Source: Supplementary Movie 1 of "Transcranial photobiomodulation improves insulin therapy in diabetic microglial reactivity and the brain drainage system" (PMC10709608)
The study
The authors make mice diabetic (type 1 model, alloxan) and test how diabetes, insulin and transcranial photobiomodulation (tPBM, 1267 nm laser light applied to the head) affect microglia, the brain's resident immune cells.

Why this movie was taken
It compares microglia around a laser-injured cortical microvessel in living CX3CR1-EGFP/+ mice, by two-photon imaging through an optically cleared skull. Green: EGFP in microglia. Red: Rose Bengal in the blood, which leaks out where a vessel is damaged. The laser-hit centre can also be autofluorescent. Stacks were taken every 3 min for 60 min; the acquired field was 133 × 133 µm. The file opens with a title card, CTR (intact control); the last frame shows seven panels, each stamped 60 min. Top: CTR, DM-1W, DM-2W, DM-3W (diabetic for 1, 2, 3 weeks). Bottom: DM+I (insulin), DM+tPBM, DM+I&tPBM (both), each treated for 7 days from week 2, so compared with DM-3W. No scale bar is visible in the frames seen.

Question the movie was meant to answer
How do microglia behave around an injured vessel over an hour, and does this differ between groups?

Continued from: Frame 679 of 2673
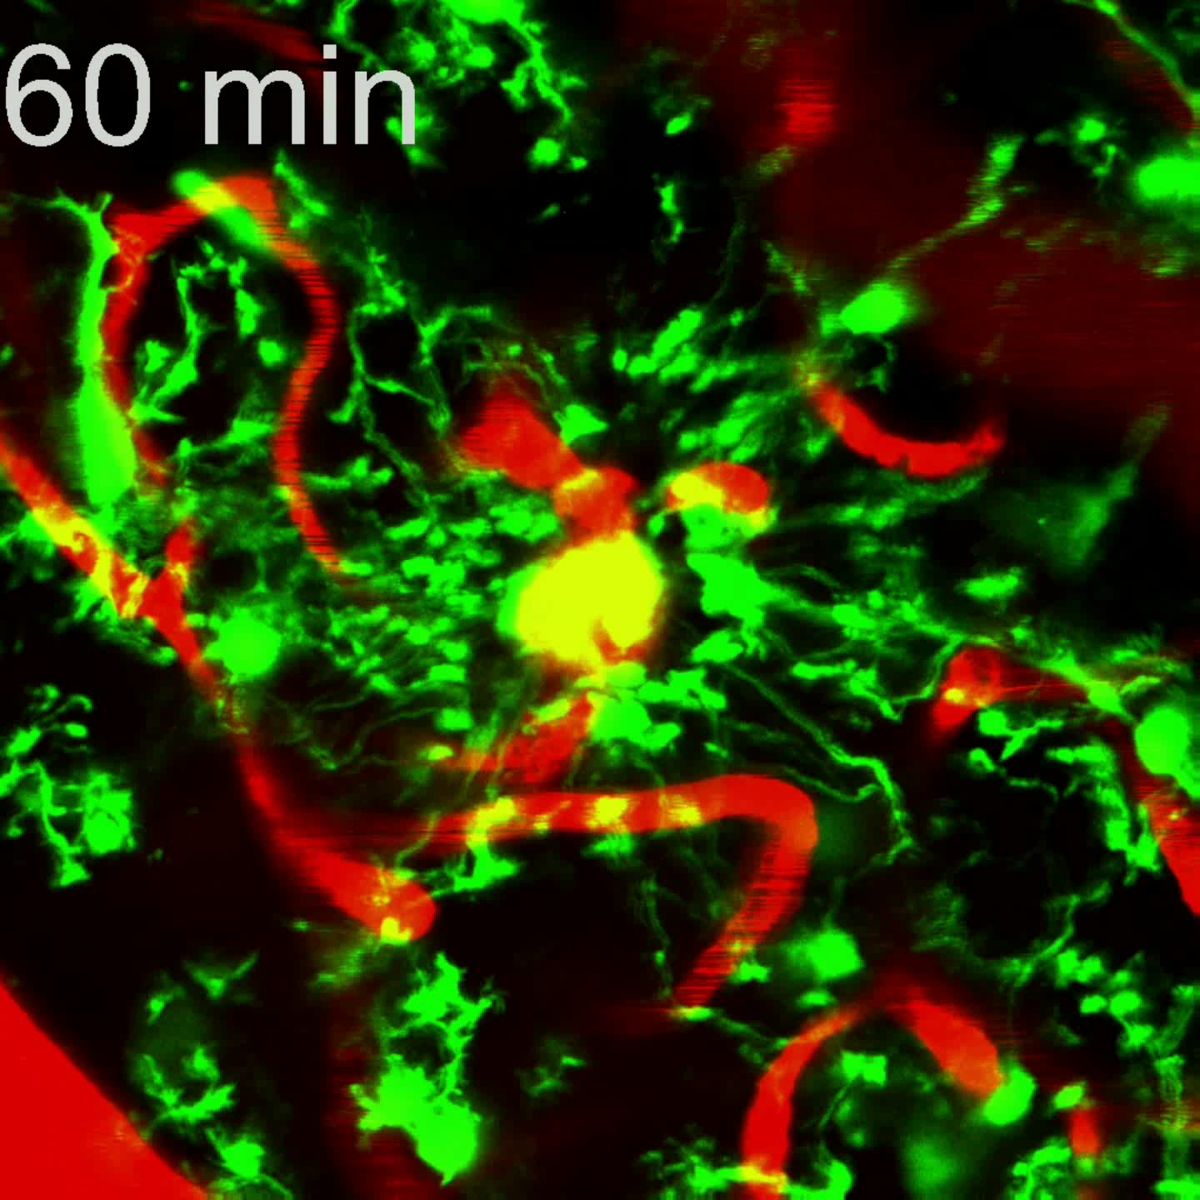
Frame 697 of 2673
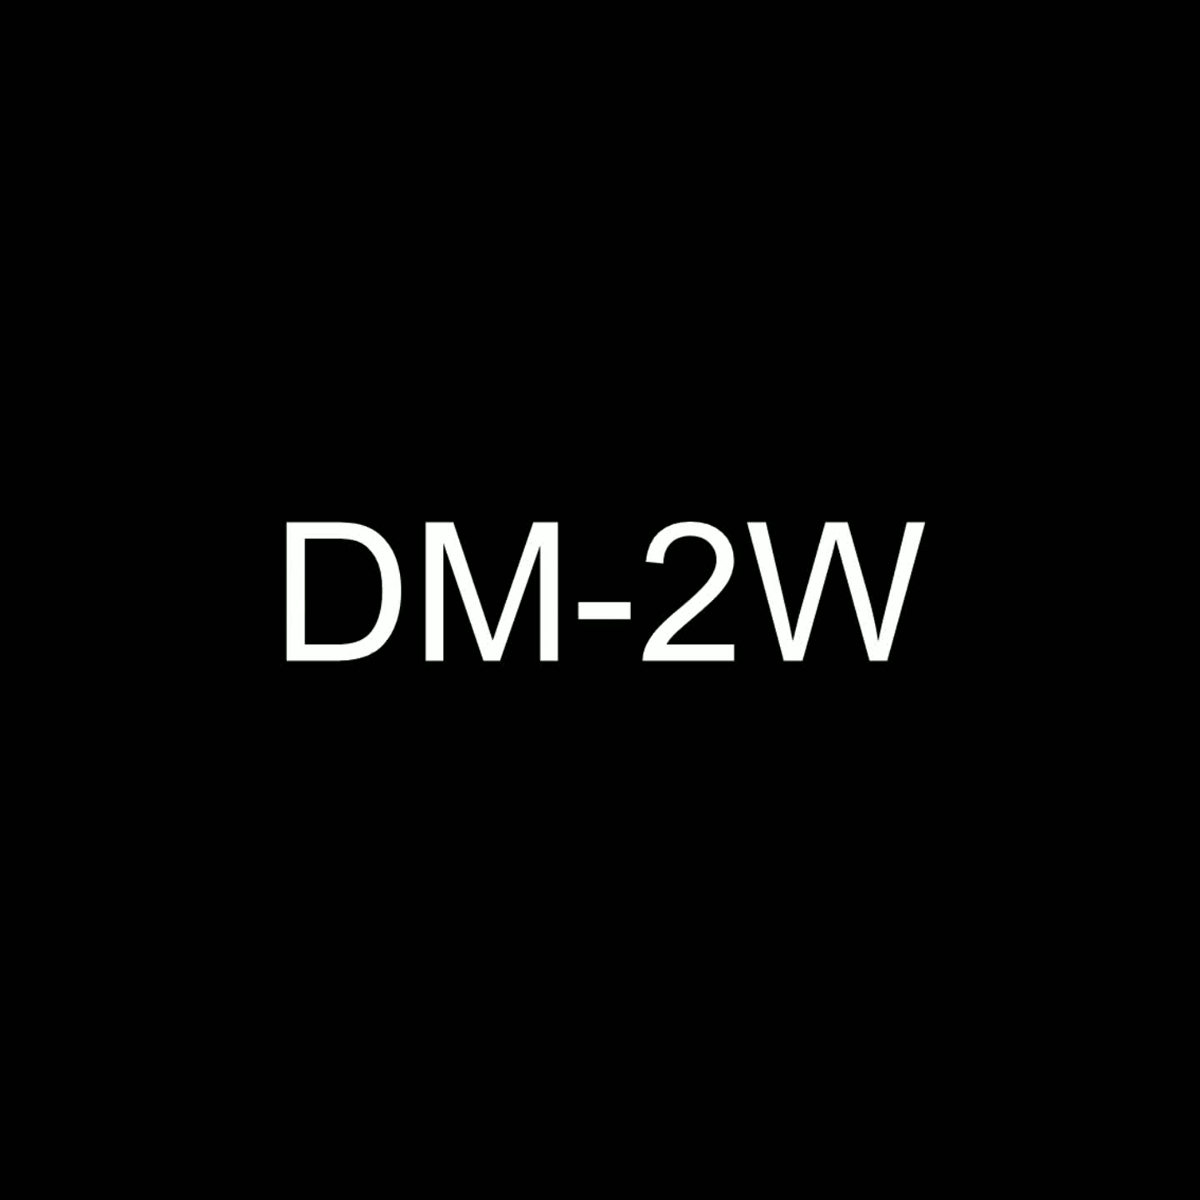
The one-week diabetic microglia show no further change, because their 60 min image is simply held. In that endpoint, process tips form thick clumps against the burn and its vessel stumps, but many others remain scattered short of it, especially on one side. The collar therefore looks looser than the control's, although tips at other depths, or a different burn shape, could give the same appearance.

The movie now moves to an animal diabetic for two weeks, with no cell visible yet. Longer insulin deficiency and high glucose could act on both sides of the response. In other work, inflammatory activation lowers microglial P2Y12 (PMC7915979), which would weaken steering toward ATP/ADP, while diabetes can damage the endothelial glycocalyx and tight junctions, making vessels leakier. If chemotaxis is failing, tips should advance more slowly over a comparable distance, as they seemed to at one week, or stop short. A late arrival across a wider empty zone would not by itself show this.

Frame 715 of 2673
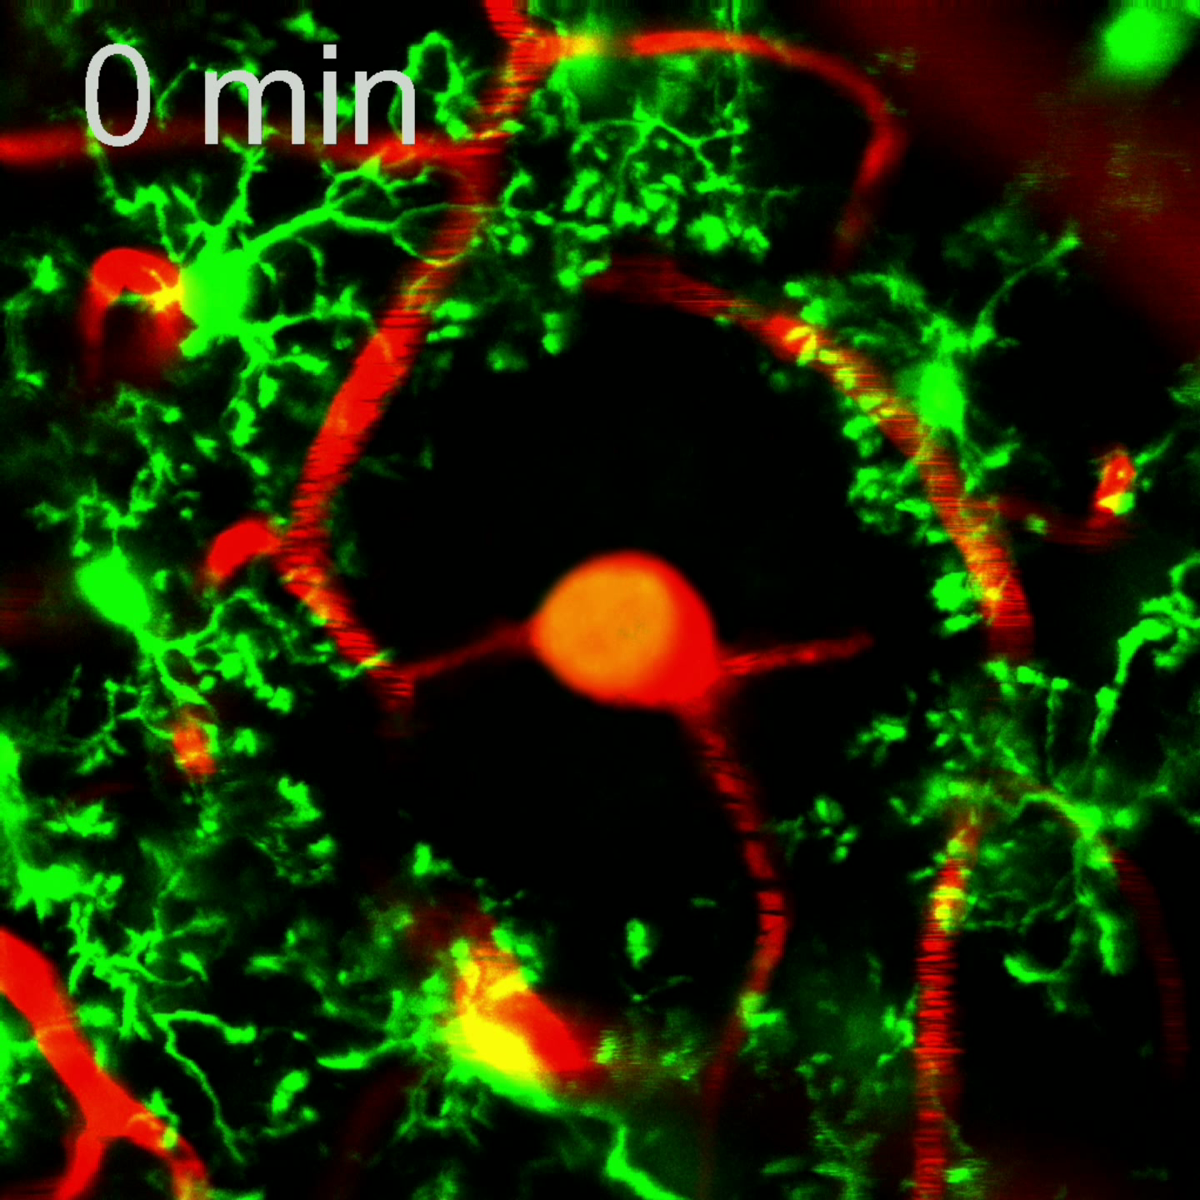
Two weeks into diabetes, the microglia remain ramified and again appear to have sensed the injury by this first stack. Swollen process tips line much of a wide EGFP-poor zone, most densely above the burn and along the curved capillary to its side, so P2Y12-type sensing is probably not lost. If the full field is shown, most tips lie about 25 µm from the burn's edge. At the control's rate of roughly 1 µm/min, they should arrive near 25 min, and at the one-week rate nearer 40 min, so a clear delay would suggest weakened chemotaxis. Several cell bodies abut vessels. The one overlapping dye below the lesion is probably a juxtavascular microglion, though perivascular macrophages also express Cx3cr1.

The burn sits where capillary branches meet. Rose Bengal swells there but stays sharply bounded, suggesting a contained leak, while the smooth inner green-channel signal is probably autofluorescence. Dark bands across the lower branch's dye mark red cells, so some flow may persist, although a single stack cannot exclude stalled cells.

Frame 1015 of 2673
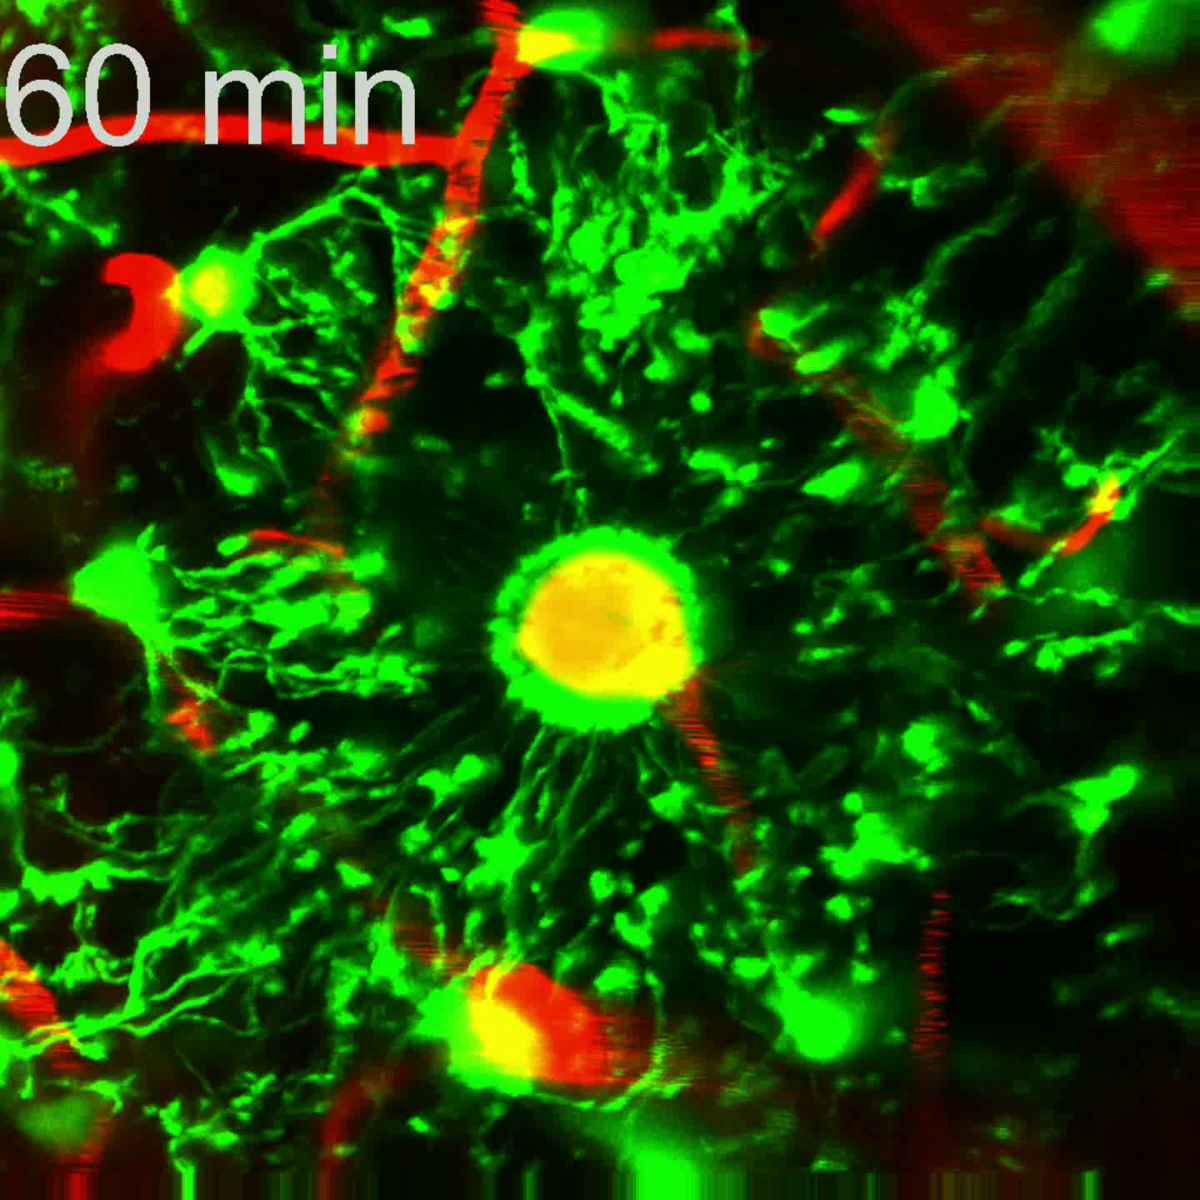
Two weeks into diabetes, the microglia still build a complete collar, but late. The tip front moves only about 4 µm in the first 9 min, is well into the empty zone by 21 min, starts to touch the burn at about 33 min, rims most of it by 39 min and forms a dense ring by the mid-40s. That misses my 25 min prediction, yet after the slow start the tips cover the remaining 22 µm at about 0.9 µm/min. The lag is therefore mainly in onset, perhaps slower sensing or weaker early ATP/ADP signalling, though one animal cannot show this.

The cell to the left of the lesion polarises without moving its body, sending a comb of processes toward the burn. Many tips elsewhere still lie short of it. The body appearing below and to the right more likely drifted into focus than migrated.

The core's green-channel signal rises smoothly before in-plane contact, so autofluorescence or processes at other depths may contribute; later, signal over the dye-only bulge fits wrapping. Dye fades from the injured side branches without a plume, probably through occlusion, partly focal drift.

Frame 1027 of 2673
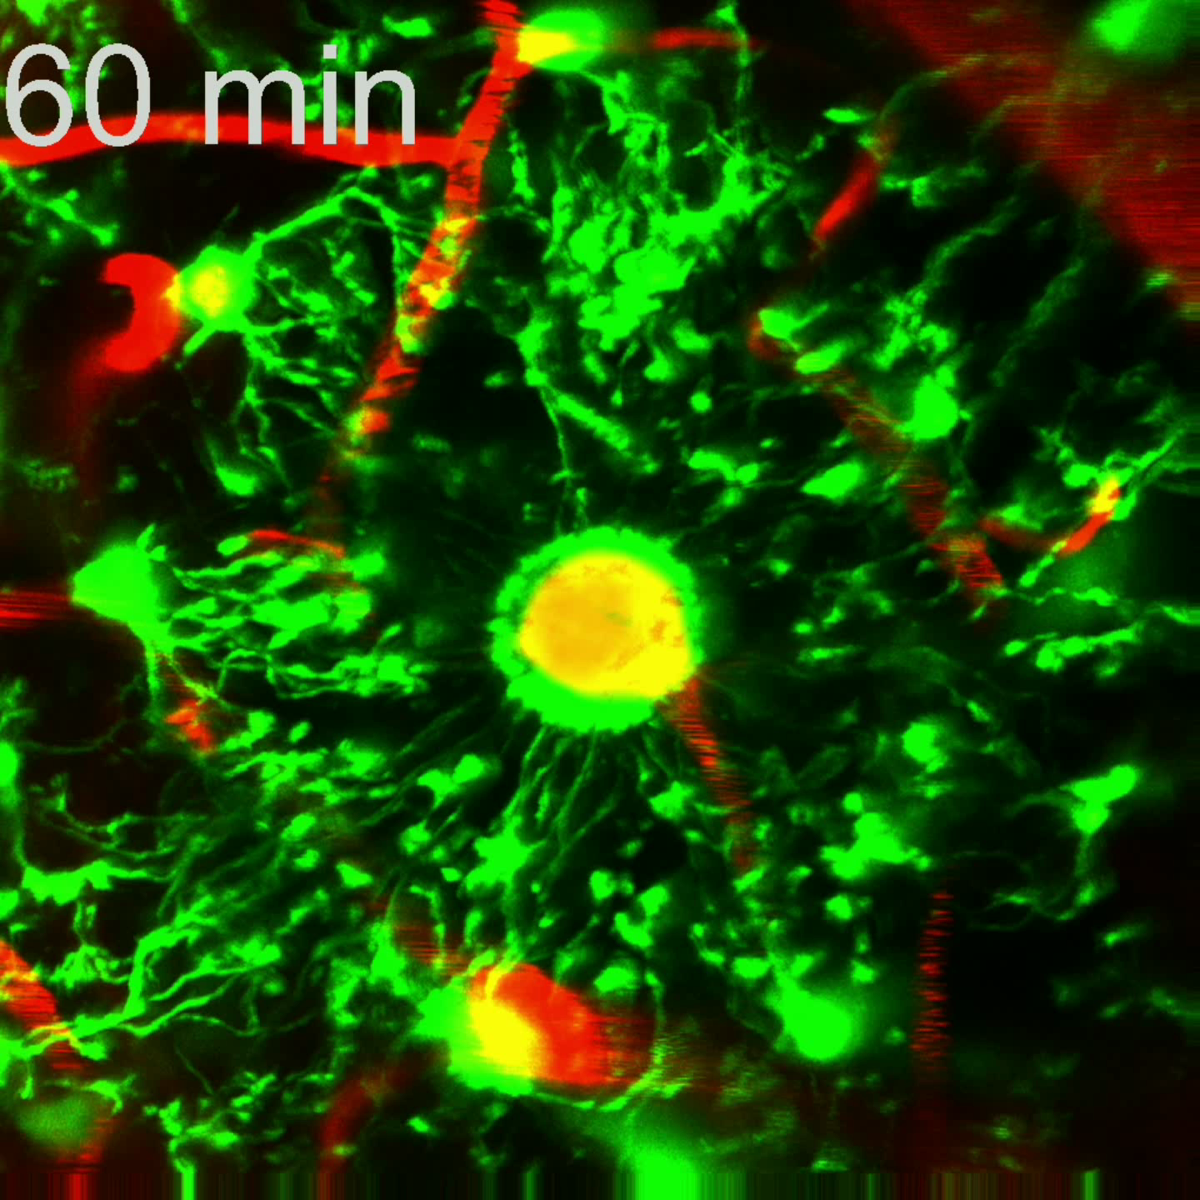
The two-week diabetic microglia show no further change, because their 60 min image is simply held, so nothing new can be read about process motion or leakage.

The endpoint does qualify my earlier "complete collar". The rim around the burn is continuous in this plane, and its scalloped outer edge fits packed process tips better than autofluorescence alone. Its visible supply is uneven, however: many radial stalks join it from the lower side, whereas the comb from the left-hand microglion ends several micrometres short, and most tips in the large cluster above remain roughly 20 µm away. Those parts of the rim may be fed by processes at other depths or by spreading tips.

Some microglia may therefore have stopped short because neighbours had already covered the burn and weakened the ATP/ADP signal, or because diabetes slowed them; a held image cannot separate these.

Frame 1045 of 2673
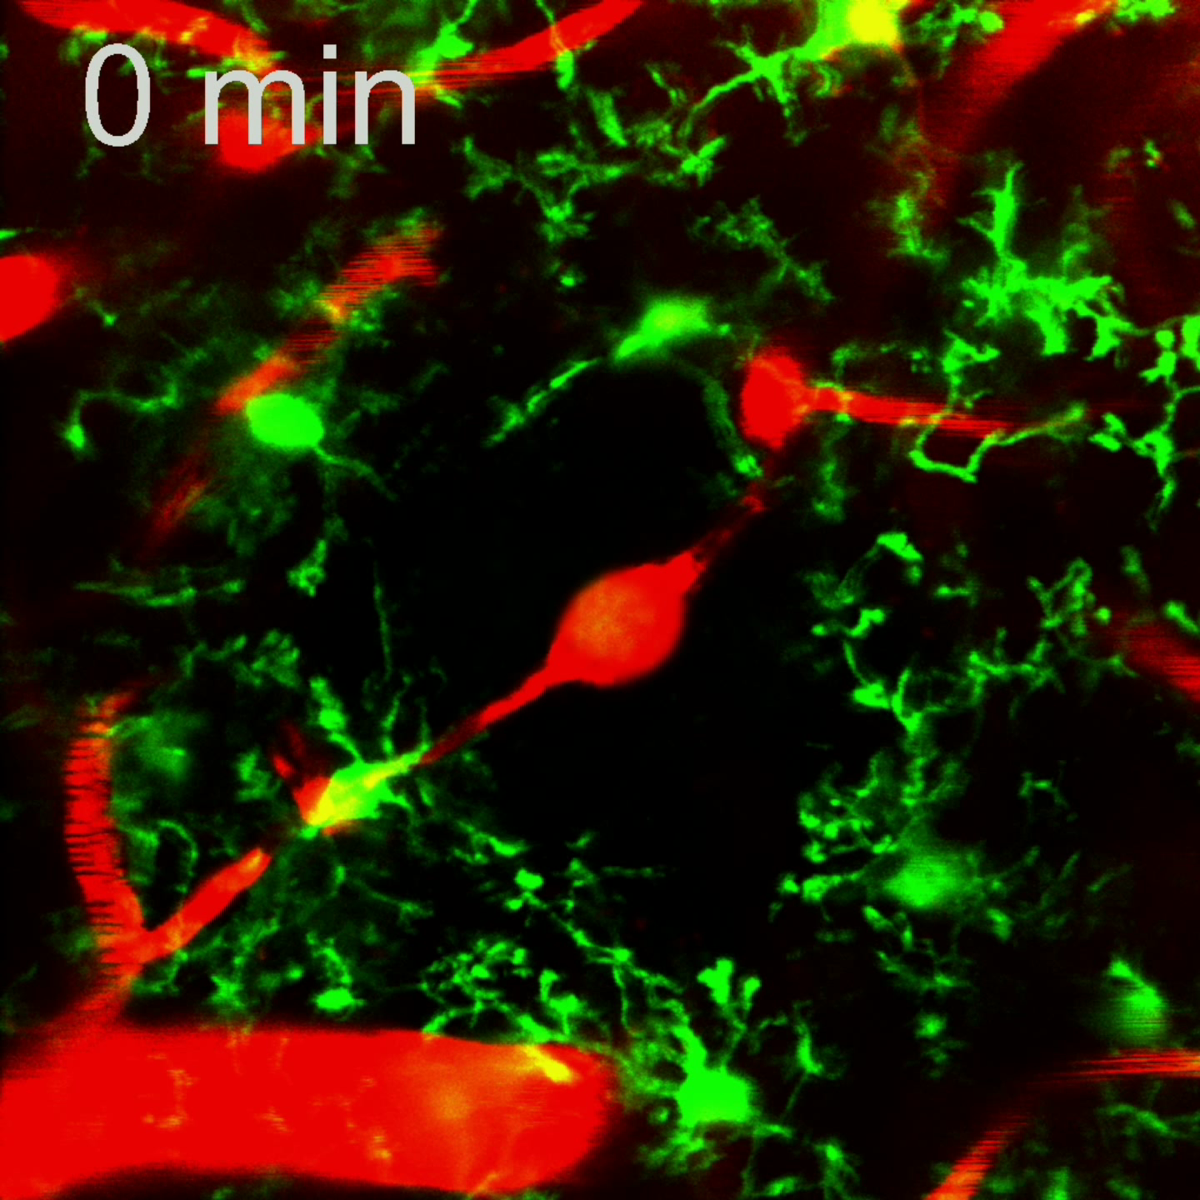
Three weeks into diabetes, the microglia in this new animal look less committed to the injury at the first stack than those in the earlier groups. Most processes around the EGFP-poor zone are thin and irregularly branched, with only a few swollen tips, mainly to the right of the burn and beside the large vessel below. Sensing may be slower, or this stack may simply have caught an earlier phase. The cell above the burn already sends two processes toward the injured side, and a probable juxtavascular microglion sits on the damaged capillary itself.

Rose Bengal fills a spindle-shaped bulge with tapering arms, suggesting trapped plasma between clotted or constricted segments, with no plume. A neighbouring capillary shows red-cell bands, so perfusion may persist there.

The nearest tips lie roughly 15–25 µm from the burn. At about 1 µm/min they should arrive within 25 min, or nearer 35 min if the two-week lag recurs; stopping short would suggest impaired chemotaxis.

